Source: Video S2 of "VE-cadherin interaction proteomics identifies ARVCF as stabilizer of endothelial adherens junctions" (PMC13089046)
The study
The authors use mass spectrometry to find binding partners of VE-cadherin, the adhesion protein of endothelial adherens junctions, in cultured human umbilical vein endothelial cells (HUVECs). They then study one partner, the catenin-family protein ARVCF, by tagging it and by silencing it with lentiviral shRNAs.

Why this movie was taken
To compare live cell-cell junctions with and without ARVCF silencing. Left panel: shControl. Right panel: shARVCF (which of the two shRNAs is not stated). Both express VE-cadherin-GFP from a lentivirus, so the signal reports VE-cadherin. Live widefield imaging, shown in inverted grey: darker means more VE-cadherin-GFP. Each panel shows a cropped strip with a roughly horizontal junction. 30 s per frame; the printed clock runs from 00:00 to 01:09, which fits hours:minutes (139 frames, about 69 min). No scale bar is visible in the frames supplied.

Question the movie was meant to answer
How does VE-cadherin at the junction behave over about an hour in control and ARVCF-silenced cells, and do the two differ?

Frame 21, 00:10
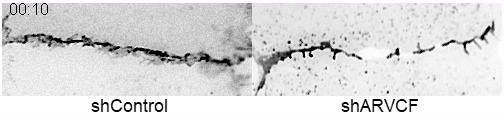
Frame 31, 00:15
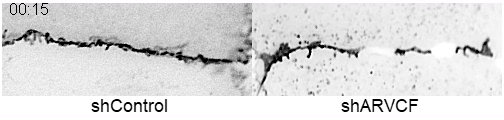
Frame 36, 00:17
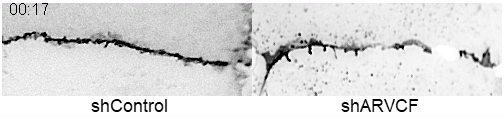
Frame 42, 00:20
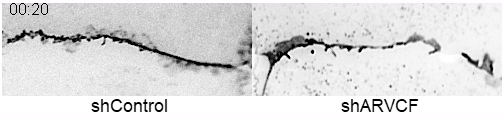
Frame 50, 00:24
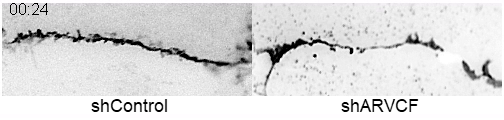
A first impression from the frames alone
A knobbed VE-cadherin spur pinches off as a body that stays fluorescent for about 50 minutes. Seen: a spur with a swollen tip lengthens between about 00:11 and 00:17, separates by 00:19, and leaves one dense round body in the lower cell that is still detectable at 01:09. Established: VE-cadherin can be pulled into a neighbour by actomyosin force, and HUVECs can form polarised VE-cadherin fingers engulfed by neighbours; GFP fluorescence falls in acidic compartments. Inference: this may be a scission event of an engulfed finger, and its long survival suggests it was not rapidly acidified or degraded. It may instead still be connected to the surface outside the focal plane, or be a surface cluster.

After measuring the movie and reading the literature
Junction finger pinches off into the neighbouring cell
In one ARVCF-silenced pair of vessel-lining cells, a finger of the adhesion protein VE-cadherin appears to pinch off as a bright spot still visible 49 minutes later, but two like events occur in the control panel and such internalisation is already published.

Endothelial cells pulling unequally on each other form VE-cadherin fingers, in which a tube of one cell is wrapped by its neighbour. The first reader saw one such finger cut off in the ARVCF-silenced panel.

What cannot be tested comes first. One colour in one focal plane, with a clipped and sharpened display, cannot show which cell made the protein, whether the body is sealed inside the lower cell, or whether it is acidic.

What is seen is one event in one silenced junction. Two stubs merge at frames 22-24 into a thick spur. It is longest at frames 32-35, shortens, and at frames 40-41 its knob separates: the strongest path back to the junction drops from 120 to 40 against a background of 30, and is at background by frame 50. The small excess at frames 41-43 leaves a thin neck possible for a few frames. The body is then found in 98 of 98 frames, to the end of the movie, moving about 40 pixels independently of the junction. It is not always the brightest spot: it ranked first in 69 of 98 frames, and other bright spots in that cell lasted 41-42 frames.

The control panel decides specificity. Two bodies leave the control junction, at frames 73-74 and 90-91; there too the link falls close to background (images). Pinch-off therefore does not require ARVCF loss. In the silenced panel about 1 of 12 tracked spurs ended this way, and no rate can be compared from one junction per condition. The two other movies, with different probes, gave no traced birth.

Persistence says little about acidity. The body's signal is clipped, and its late fade is shared by the junction and by image sharpness. Both control bodies dimmed sooner, but three bodies in differently scaled panels do not support a comparison.

The best explanation is internalisation of an engulfed junction finger. Whether it carries the neighbour's protein is open: a 2016 study found 9% of internalised vesicles transferred and 81% endocytosed.

The source text does not discuss these bodies in the passages read, yet Figure 5C shows this one unmarked from 20 to 50 min. The process is published: trans-endocytosis between HUVECs in 2014, and fingers that elongate, shorten and internalise, with dynamin-2 at scission, from the same laboratory in 2026. What is left as new is one long record of one body, which is of small interest without two-colour mosaics and counts.

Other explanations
(1) Cis-endocytosis by the lower cell with its own protein (part of the 0.8 above): 0.4. For: 81% versus 9% transferred in Dorland 2016. Against: a whole micrometre-scale finger becomes the body.
(2) Surface cluster or left-behind adhesion carried by surface flow: 0.1. Not tested.
(3) Still joined by a thin or out-of-focus neck: 0.08. For: a link 8-12 units above background at frames 41-43. Against: link at background from frame 50 and 40 px of travel.
(4) Pre-existing vesicle unmasked, or drift, splice or repeat artefact: 0.02. Against: checks.
A specific effect of ARVCF loss is a separate question: 2 control events to 1 silenced event count against it.

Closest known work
Nearest: PMC13404086 (passages read; same laboratory, J Cell Biol 2026). Same: engulfed double-membrane VE-cadherin fingers elongate, shorten and internalise into follower cells, seen in widefield live imaging, with SNX9 and dynamin-2. Differs: BAR proteins, mainly other endothelial cells (BOECs), not ARVCF; I found no one-hour follow-up of a single body in the passages read.
PMC3946293 (passages read; PLoS One 2014). Same: VE-cadherin-EGFP buds off HUVEC junctions into the neighbour and remains in recipient cells. Differs: two colours prove transfer; no ARVCF silencing.
PMC4947187 (passages read; 2016). Asymmetric internalisation from trailing ends; 9% of vesicles transferred.
PMC8110786 (passages read; 2021). Trafficking complex at asymmetric junctions.
PMC6159904, Hayer 2016 engulfed fingers: could not be opened; known only by citation.
Left as new: only one continuous 49 min record of one body in an ARVCF-silenced pair.

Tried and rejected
First track locked onto a wrong spot, replaced in a check. First script failed. The mmc2 round-body track started on the wrong bright feature and is not evidence; its pre-existing double-positive body and a tip left as the cell edge retracts have no proven link. A thin spur at frames 31-49 seemed to detach but rejoined or retracted, so it is not counted. ARVCF specificity rejected: 2 control events. Reading pH from intensity rejected: clipping and shared fade. Event rates not compared: one junction per condition; spur denominator measured only in the shARVCF panel. The second control body's track is unreliable after about frame 106, where it jumps to the junction.

